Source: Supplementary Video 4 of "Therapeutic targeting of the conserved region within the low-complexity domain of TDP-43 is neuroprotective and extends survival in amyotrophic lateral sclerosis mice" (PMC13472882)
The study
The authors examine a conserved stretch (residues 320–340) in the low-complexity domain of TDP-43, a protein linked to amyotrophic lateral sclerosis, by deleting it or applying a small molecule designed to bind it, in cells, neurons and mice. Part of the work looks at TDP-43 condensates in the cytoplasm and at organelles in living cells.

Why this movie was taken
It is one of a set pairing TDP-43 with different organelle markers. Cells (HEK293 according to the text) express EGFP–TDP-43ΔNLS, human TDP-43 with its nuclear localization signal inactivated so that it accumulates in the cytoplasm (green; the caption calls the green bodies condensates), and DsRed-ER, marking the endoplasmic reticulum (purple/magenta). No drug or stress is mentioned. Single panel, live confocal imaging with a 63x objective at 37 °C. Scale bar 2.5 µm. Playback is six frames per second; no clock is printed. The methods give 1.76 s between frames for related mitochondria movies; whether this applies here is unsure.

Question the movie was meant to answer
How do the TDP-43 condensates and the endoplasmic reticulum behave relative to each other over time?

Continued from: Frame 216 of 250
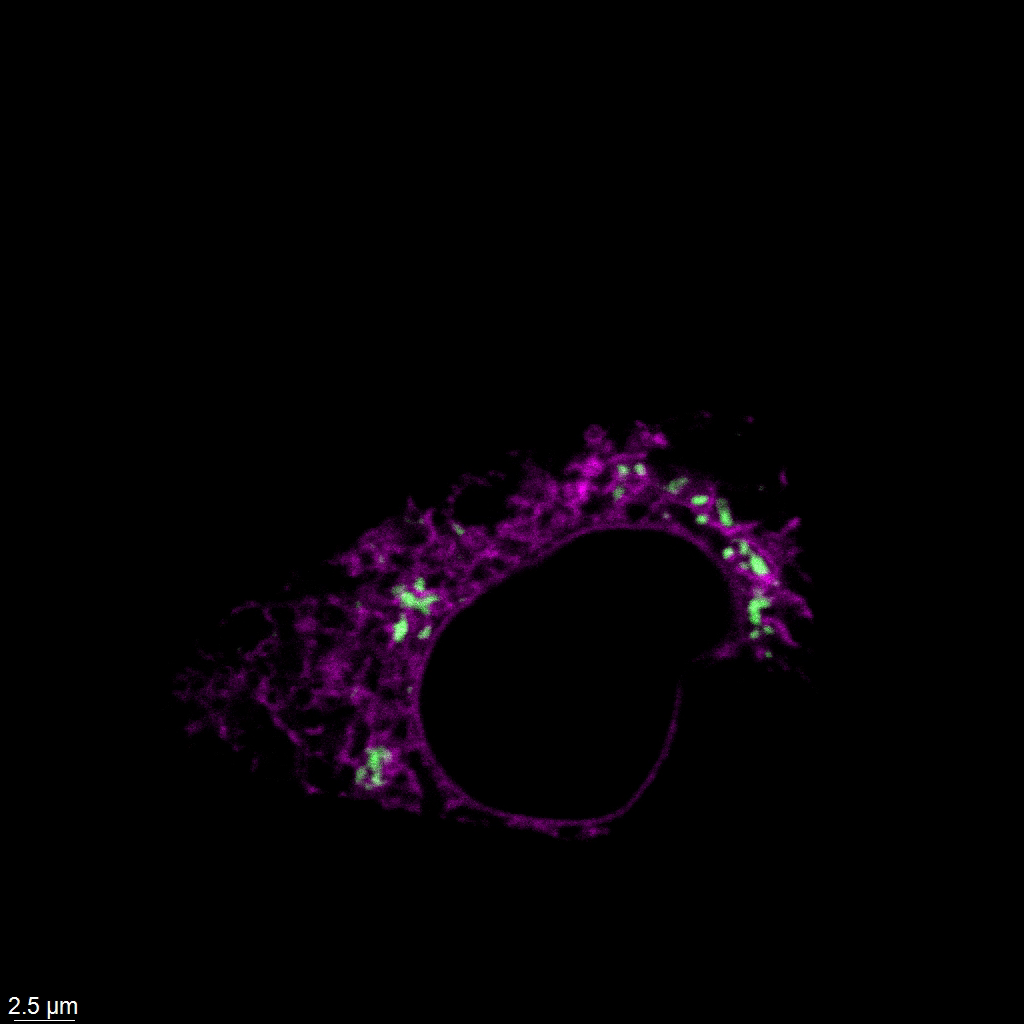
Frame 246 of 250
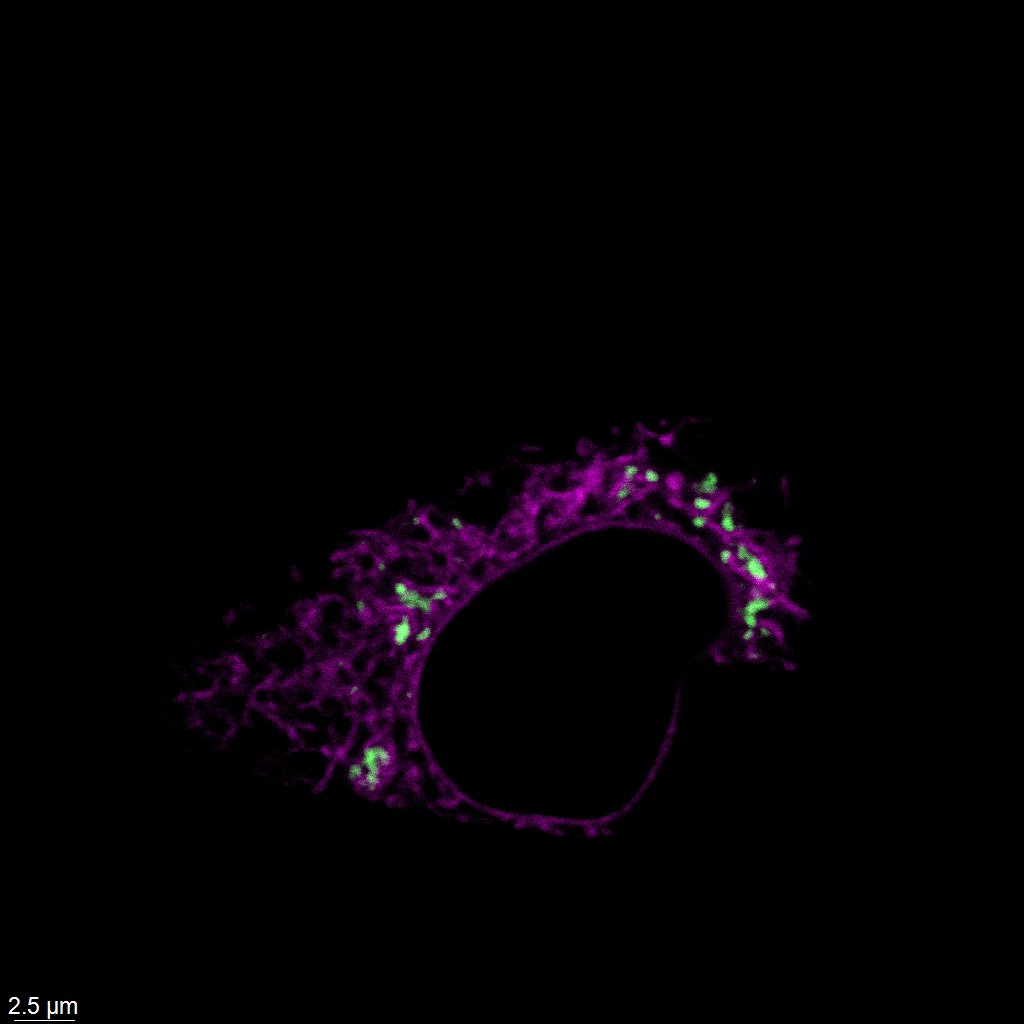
One TDP-43 condensate now breaks the pattern of small, local movement, and ER moves with it. Above the nucleus, a slanting body travels roughly 1.3 µm along the perinuclear ER, away from the tapered end, mostly over four successive images (frames 221–241), and draws up against a neighbour that hardly moves. Behind it, a round DsRed-ER-labelled body comes into view at frame 226, travels the same way by about 0.9 µm and keeps a nearly constant distance from it during the run. The pair behind that shifts by only about 0.3–0.5 µm. Displacement thus falls off behind the traveller, as expected if a local patch of ER and cytoplasm is dragged along. Motor pulling on that patch is possible but unproven, and nothing here shows a motor acting on the condensate itself. Confinement is therefore strong but not absolute.

Beside the nucleus, the lobed group loses its upper body, then resolves into a compact bright lobe and a dimmer, thinner branch, consistent with loosely joined pieces, although part of it may be leaving focus. The large angular condensate and its oval neighbour hold still. The column's hooked shape stays irregular as curved ER surrounds it and a straight tubule forms nearby. ER strands break up the recent perinuclear cleft, so the membrane still remodels faster than most condensates move.

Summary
EGFP–TDP-43 that cannot enter the nucleus persists as many small cytoplasmic condensates, while the ER around them continually rebuilds its network. The 250 frames hold only 50 different images, each shown five times, so if the related movies' 1.76 s interval applies the movie spans about a minute and a half. The nucleus stays free of detectable EGFP. ER polygons in the tapered end are already rearranged by frame 16, three images in, and perinuclear gaps open and close through frame 246, probably through tubule pulling, sliding and fusion.

The condensates mostly keep their neighbourhoods. The large angular one beside the nucleus moves outward by frame 76 together with its oval neighbour and the adjacent nuclear envelope, returns by frame 111 and ends within about 0.2 µm of its starting position. Neighbours sometimes shift together and sometimes separately. Touching bodies separate (frames 111–146) and partly reconnect (by frame 181) without clear rounding, suggesting viscous or solid-like material, or clustering. Late on (frames 216–246), one body above the nucleus travels about 1.3 µm along the perinuclear ER, with a round ER-labelled body moving behind it. ER signal falls by about 60%, probably mainly from bleaching; it falls most in the tapered end, so focus or ER withdrawal may contribute there.

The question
The movie answers partly. TDP-43 condensates lie among and often touch ER, mainly in its denser regions, but persist locally while individual ER meshes turn over (frames 1, 41, 111, 181 and 246). Shared shifts (frames 16–41 and 146–181), the pair moving with the envelope (frames 41–76), and the late traveller moving with ER suggest loose mechanical coupling between condensates, ER and surrounding cytoplasm. Uneven movement (the lobed group in frames 41–76, the large condensate in frames 111–146) argues against rigid attachment of all of them. In other cells, some P-bodies are tethered to ER, judged by contact sustained as tubules move [PMC10088059]; that test is hard to apply in ER this dense, where chance contact in one optical plane is likely. Overlap inside the bodies is not evidence either: their DsRed-channel signal keeps a nearly constant excess over the surrounding ER as the ER signal halves, as EGFP bleed-through or display blending would. Stable or transient tethering remains unresolved. There is no comparison cell, so effects of TDP-43 on ER cannot be judged.

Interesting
First, condensates touch and separate yet stay angular or branched. This could mean arrested, gel-like material or clusters of distinct bodies. I am fairly confident of the irregular shapes, less so of the material state, since a minute and a half is short for slow relaxation. FRAP, fast volumetric imaging and the 320–340 deletion could test this.

Second, at the cell's end opposite the taper, the EGFP signal roughly doubles by frames 111–246 while the number of distinct bodies stays near ten. About 40% of the starting signal is added within the first new image, and EGFP above the nucleus falls and later recovers. Refocusing or tilt is therefore the likeliest cause, although some bodies may also cluster. Total EGFP intensity from three-dimensional stacks would distinguish these.

Third, the late traveller, the ER-labelled body behind it and the pair farther back all move the same way, by about 1.3, 0.9 and 0.3–0.5 µm. I am fairly confident of the shared movement; whether ER carries the condensate or both are swept along is open. Nocodazole would test for microtubule-dependent pulling, and super-resolution or correlative electron microscopy could look for close contacts, including where curved ER lies around the column near the tapered end (frames 41 and 246).

